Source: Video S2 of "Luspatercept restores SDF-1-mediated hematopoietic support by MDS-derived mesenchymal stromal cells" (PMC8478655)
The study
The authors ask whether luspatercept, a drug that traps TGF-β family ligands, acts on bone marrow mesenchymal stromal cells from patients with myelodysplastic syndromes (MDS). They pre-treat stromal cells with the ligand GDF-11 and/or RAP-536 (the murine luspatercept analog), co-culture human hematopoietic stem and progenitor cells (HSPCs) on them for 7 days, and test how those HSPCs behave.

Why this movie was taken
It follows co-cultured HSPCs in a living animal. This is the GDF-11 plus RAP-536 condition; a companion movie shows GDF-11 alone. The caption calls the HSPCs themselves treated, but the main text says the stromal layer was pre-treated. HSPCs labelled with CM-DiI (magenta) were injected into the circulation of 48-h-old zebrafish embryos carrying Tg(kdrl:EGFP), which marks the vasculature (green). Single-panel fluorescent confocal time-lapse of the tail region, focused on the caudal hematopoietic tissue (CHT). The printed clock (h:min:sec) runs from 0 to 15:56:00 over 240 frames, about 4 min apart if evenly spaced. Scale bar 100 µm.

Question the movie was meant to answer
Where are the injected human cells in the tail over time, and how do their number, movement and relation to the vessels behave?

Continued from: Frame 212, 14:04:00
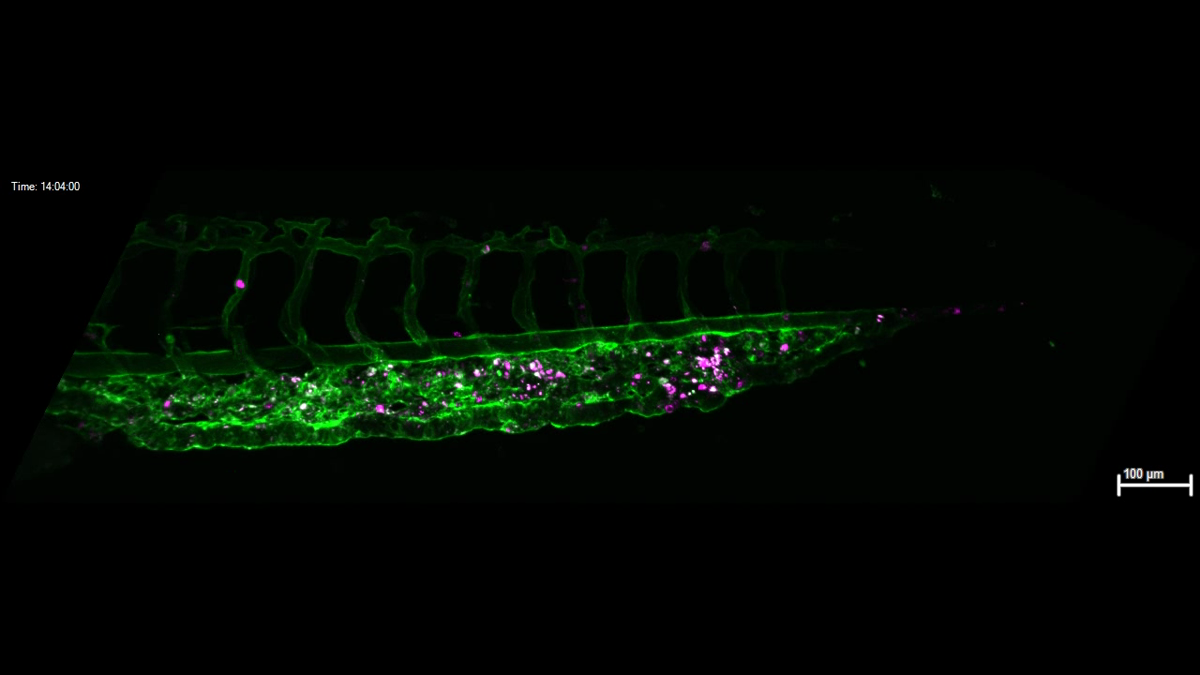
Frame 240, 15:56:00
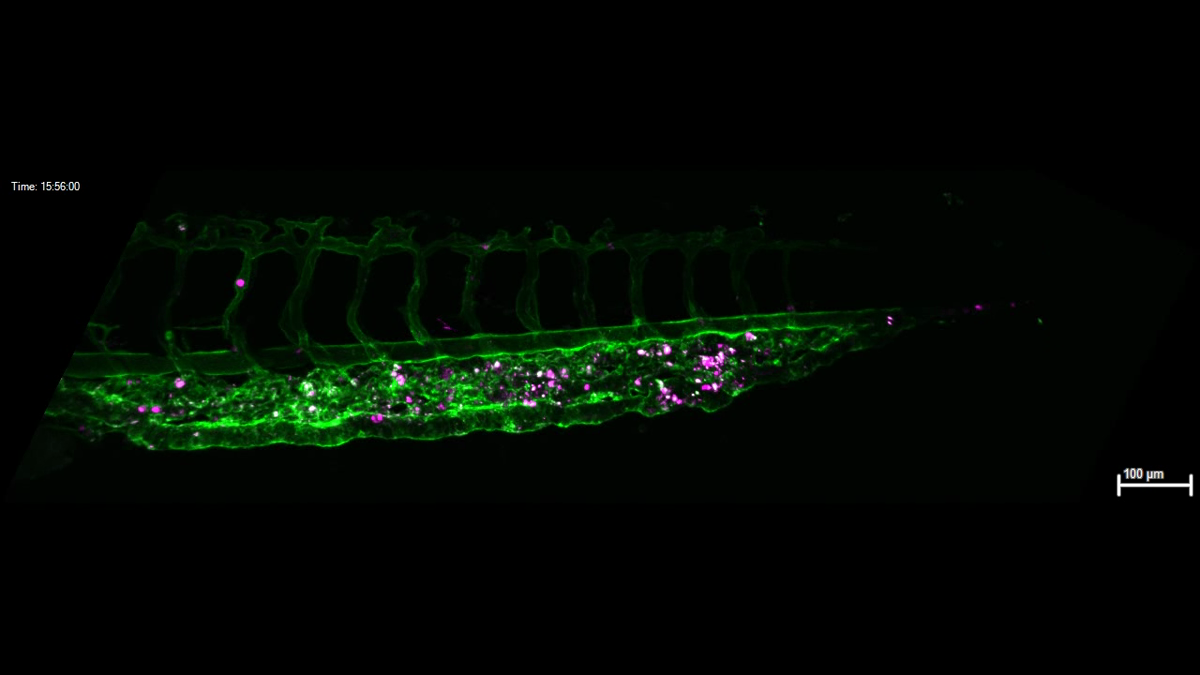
The CHT ends the recording with more CM-DiI than at any earlier sampled time and with cells still settling. In the headward plexus, a body that had lain near the same spot since the previous interval stretches and shifts toward the head at about 14:40 and lodges again near the ventral vein, joined by another by 15:00. At 14:44 a stretched body appears just beneath the artery, then rounds up and stays. All three move little through 15:56, longer than most recent contacts, which suggests firmer arrest. Traffic continues: stretched bodies in the dorsal vessel at 15:20 and a row of bright ones in an intersegmental vessel at 15:40 are each gone 4 minutes later.

The EGFP-overlapping spot in the headward plexus opens by about 14:15 into an EGFP ring roughly 20 µm across, with CM-DiI at its rim and lower edge, and holds to the end. Endothelium closing around a human cell would look like this, but so could a phagocyte holding labelled debris.

The speckled body dorsal to the artery elongates after 15:00 and moves some 20 µm farther away, favouring active crawling outside the vessels by a dye-laden macrophage or an extravasated HSPC. A granular CM-DiI patch in the dorsal mid-plexus also grows clearer. The main cluster and the joined intersegmental body stay put, but retained dye cannot establish living, engrafted HSPCs.

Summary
The CHT works as a slow-flow niche: circulation delivers human HSPCs through the artery and intersegmental vessels, venous sinusoids slow them, and venous return carries released cells headward. A large body joined scattered specks in the caudal plexus between 00:08 and 00:12, and that cluster persisted to 15:56. Around it, cells kept exchanging. Bursts of arrivals, such as those at 02:52, 07:28 and 12:44, were mostly gone within 4–20 minutes. Others crept at about 1–3 µm/min, far slower than flow, probably through repeated adhesion or squeezing through narrow sinusoids. Long holds could also end: one headward-plexus HSPC stayed within about 10 µm from 07:56 to 12:48 and then left. Two intersegmental cells climbed their vessels; one reached the dorsal vessel by 06:56 and stayed at the junction, while the other slid back, climbed from about 06:00 to 12:48, was joined by a second body and stopped. By 15:56 CM-DiI was spread more widely through the plexus.

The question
The movie answers partly. Human-derived signal lies mainly in the CHT throughout, with a minority at the artery, intersegmental and dorsal vessels. CM-DiI-positive area rises about threefold from 00:00 to 15:56, mostly after 08:00. In the companion GDF-11-alone movie the same measure rises 1.3-fold or less. Bodies of roughly cell size increase less here, from 18 to 28, so fragments and dye transfer account for part of the rise. With one embryo per condition and different fields of view, this is not evidence of a drug effect. Movement is mixed: brief arrest, slow headward travel, intersegmental climbing, prolonged retention, and some motion against venous return. Most cells overlap vessels in projection, so luminal and extravascular positions cannot be separated reliably, and viability is not shown.

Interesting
Two large bodies left the caudal cluster slowly at first, at about 0.7 µm/min. One was gone by 12:52; the other reached the ventral vein, then turned back and wandered nearby from 10:04 past 12:00. Adhesions may weaken before flow takes over, but the second cell probably also crawls. I am moderately confident of the pattern, less of the mechanism. Blocking VLA-4 or CXCR4 while imaging flow would test it.

Some CM-DiI became granular or EGFP-overlapping; bodies moved beyond the visible vessel tip and, from about 10:04, across and dorsal to the artery. Host macrophages probably carry some of it, since they engulf human CD34+ cells within hours in other zebrafish embryos [PMC11063059], but HSPCs may also have extravasated. One EGFP-overlapping body lasted from 08:52 and became an EGFP ring, which could be endothelial wrapping. The behaviour is fairly clear, the identity uncertain. A macrophage reporter, a human-specific nuclear marker and optical sections would decide.

Host endothelium forms more conspicuous sprouts and loops above the dorsal vessel by 08:04–15:56 than at 00:00. Similar loops are present with GDF-11 alone, so this is probably normal development rather than an effect of RAP-536. Uninjected siblings would test whether human cells contribute.

